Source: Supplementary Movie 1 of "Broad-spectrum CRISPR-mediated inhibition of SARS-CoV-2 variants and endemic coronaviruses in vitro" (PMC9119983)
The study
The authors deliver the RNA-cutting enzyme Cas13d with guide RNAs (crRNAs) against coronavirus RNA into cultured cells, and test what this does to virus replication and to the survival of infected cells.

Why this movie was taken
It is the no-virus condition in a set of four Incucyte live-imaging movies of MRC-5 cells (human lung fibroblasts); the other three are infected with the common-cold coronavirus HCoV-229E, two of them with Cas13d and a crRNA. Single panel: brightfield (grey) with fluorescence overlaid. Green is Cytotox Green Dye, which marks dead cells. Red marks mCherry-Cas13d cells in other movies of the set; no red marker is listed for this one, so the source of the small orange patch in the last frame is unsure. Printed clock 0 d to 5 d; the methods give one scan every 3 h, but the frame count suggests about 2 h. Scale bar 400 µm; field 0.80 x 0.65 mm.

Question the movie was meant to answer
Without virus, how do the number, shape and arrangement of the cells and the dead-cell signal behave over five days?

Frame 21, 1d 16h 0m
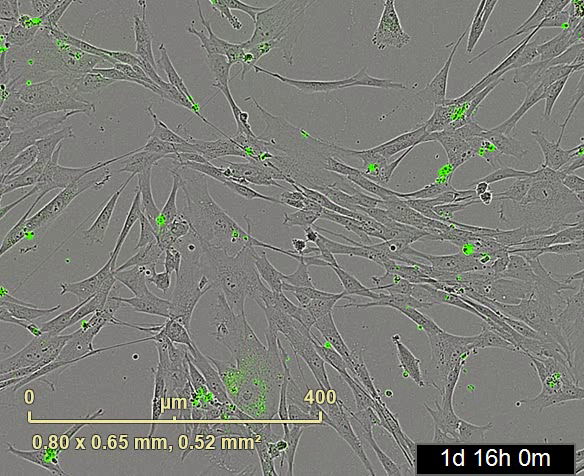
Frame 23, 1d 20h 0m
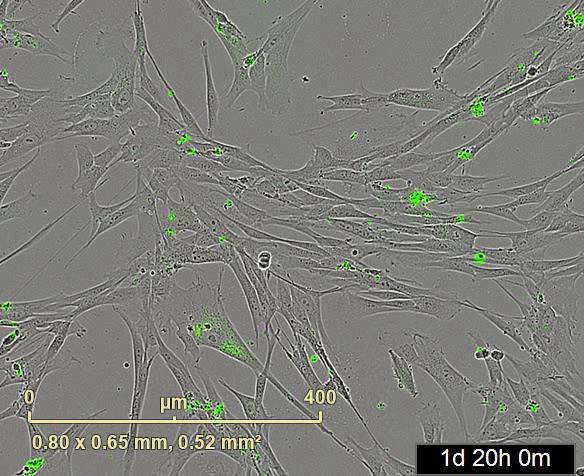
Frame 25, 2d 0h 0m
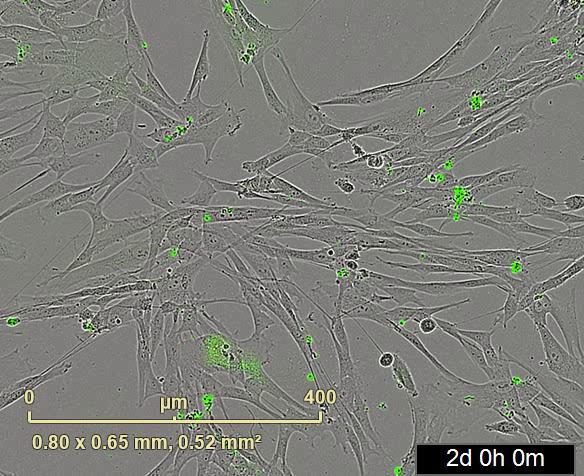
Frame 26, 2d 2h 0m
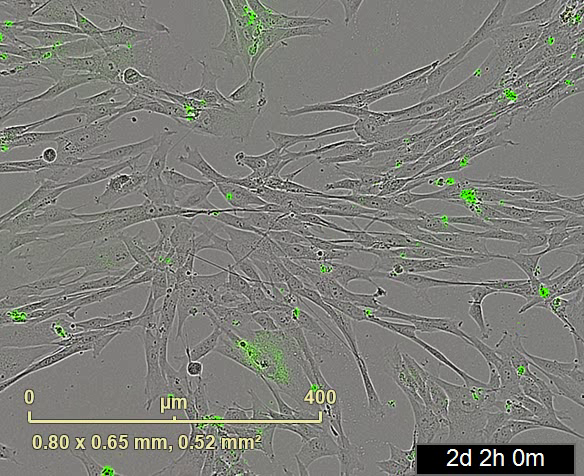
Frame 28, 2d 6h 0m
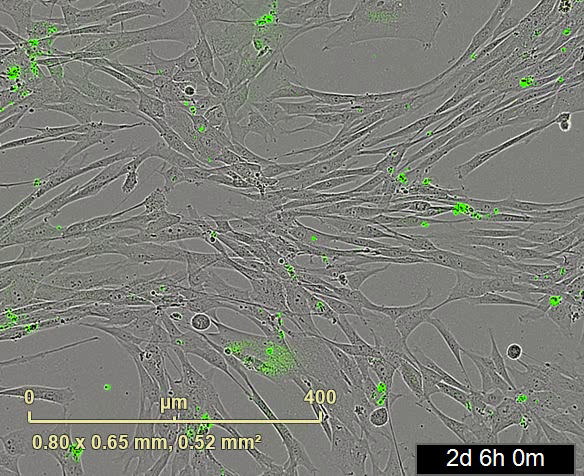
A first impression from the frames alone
Fluorescent puncta in a moving cell shift from mainly dye-channel emission to mainly the second channel. From about 1d 10h a broad, spread cell carries fine puncta beside an unlabelled nucleus while it crawls and changes shape. The puncta look dominated by the Cytotox channel on day 2, mixed from about 3d 6h, and mainly second-channel by 4d 10h to 5d. The earlier measurement in the notes found the second-channel signal steady while the dye-channel signal fell. A membrane-impermeant DNA dye should not label vesicles in an intact cell. Possible explanations are dye-labelled corpse DNA being degraded in lysosomes beside lipofuscin-like pigment, pinocytosed dye being quenched, or a contaminating mCherry particle. If the first is right, the ratio of the two channels would report corpse digestion inside one living fibroblast, and such cells would bias dead-cell area measurements.

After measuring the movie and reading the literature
Glowing specks in one fibroblast turn green to red
In uninfected lung fibroblasts, the fine green-dye specks in one spread, living cell (perhaps two by day 3) lost their green over about two days and left a weak orange-red glow, while the other green-specked areas measured faded without becoming red.

What cannot be tested comes first: the cause. A no-dye control, raw channels, spectra and a lysosome marker are all missing, and this is one event in one field.

The colour change itself is there. On day 2 a broad fibroblast with a clear, unlabelled nucleus crawls through the lower centre, its cytoplasm filled with fine green puncta. The dead-cell dye should not enter an intact cell, so the puncta are most simply vesicles holding stained debris or dye; this is inferred.

With the overlay unmixed against corpse colour, red/green in the upper patch moves from 0.07-0.15 on day 2 to 0.40 at frame 40, 1.1 at frame 49 and 3.1 at frame 61. The lower patch goes from 0.16 to 0.72 by frame 46 and 2.2 at frame 61. Both dip around frames 49-53, when new green debris lies beside them. The late red does not depend on the unmixing coefficient.

Several measurements go against the first account. The red was not shown to be steady: its day-2 value could be colour mixing, and the two-patch sum rises from about 7,300 to 11,000 units between frames 36 and 43-46, then stays at 9,000-11,400. The lower patch by itself loses over half its red. The label divides into separately moving patches at frames 31-36, partly under scale-bar text, so one-cell identity is not secure. Green falls across the field at the same time.

The most informative comparison is inside the same movie. A large group of green puncta at the top loses over 95% of its green between frames 36 and 46 and leaves no measurable red; 0 of 4 regions followed through their fade, in two movies, became red-dominant. Outside the track, 9 of 2,075 object-frames had R/G above 0.3, including a yellowish dense clump, and none was red-dominant. The red is therefore peculiar to these patches, and the channel ratio is not a general readout of corpse digestion.

I favour uptake of debris or dye by a cell that also holds autofluorescent or undigested red residue (about 45%); red-emitting cargo is the main rival (about 25%). Movies 3 and 4 cannot help, because mCherry fills the channel.

The text passages found do not discuss it, but Fig. 2e's day-5 uninfected tile appears to show the orange streak, unexplained. Green loss with lasting red is the designed behaviour of the epHero probe; lysosomal autofluorescence is a known confound of engulfment assays. The modest practical point is that green signal here includes some in apparently living cells.

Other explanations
1. Foreign or already red-emitting cargo taken up by this cell (mCherry-containing fragment, contaminant, or an autofluorescent corpse clump); about 25%. For: mCherry survives lysosomes; Movie 2, with no listed red marker, has a small moving red/yellow speck; a yellowish dense clump exists in this very movie. Against: no ingestion event seen; red sits in two or three fine-puncta patches.
2. A red product made from cargo or dye (photoconversion, shifted dye emission, oxidised residue); about 15%. For: red appears to rise as green falls; Movie 2 corpses become yellower (green-pixel R-B/G-B median 0.24 early, 0.36 at f61). Against: comparison puncta lose green with R/G mostly 0-0.1.
3. Slowly dying or leaky cell; about 10%. Against: unlabelled nucleus and motility in f21-30. The nucleus cannot be followed in the dense late layer.
4. Bleed-through, overlay scaling or compression; under 5% for the late red (red-dominant, nearly independent of k), fully possible for the day-2 red.
5. Acid quenching, DNA degradation or dye dilution: alternative mechanisms for green loss, compatible with all the above and not separable here.

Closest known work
Nearest: PMC11024195 (opened), epHero, an mCherry-eGFP probe in apoptotic cells; green is quenched in acidic phagosomes while red persists. Same: green falls and red lasts, in phagocytes. Different: designed probe in engulfed cells; here a DNA dye and an unidentified red emitter. It states that quenching does not prove degradation.
PMC10624656 (opened): lipofuscin-like lysosomal autofluorescence confounds engulfment measurements in microglia. Same confound; different cells, tissue sections.
PMC11249248 (opened): lipofuscin as senescence marker in cultured human fibroblasts. No dye uptake, no time course.
PMC5712531 (not opened, abstract): fibroblasts among non-professional phagocytes. PMC3596287 (not opened, abstract): DNase II digests engulfed apoptotic DNA.
Left as new: only one example of a dead-cell dye's puncta giving way to red in a fibroblast culture, cause unknown. Nine searches, titles and abstracts, found no such report; not exhaustive.

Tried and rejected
Bleed-through as source of the late red: rejected, k 0.19-0.31 changes frame 58 by about 6%. Display cut-off hiding red when the cell is spread: not supported, f22 (2,042 px) and f24 (946 px) give 5,536 and 5,898. Whole-field bleaching as sole cause: a compact green object in mid-field stays bright into day 5. General law for puncta: rejected. 'No other red excess anywhere': my first wording, withdrawn after a check (9 of 2,075 object-frames above R/G 0.3, none red-dominant). Fixed red area at the lower centre of Movie 2: stationary, so illumination or correction, not a cell.

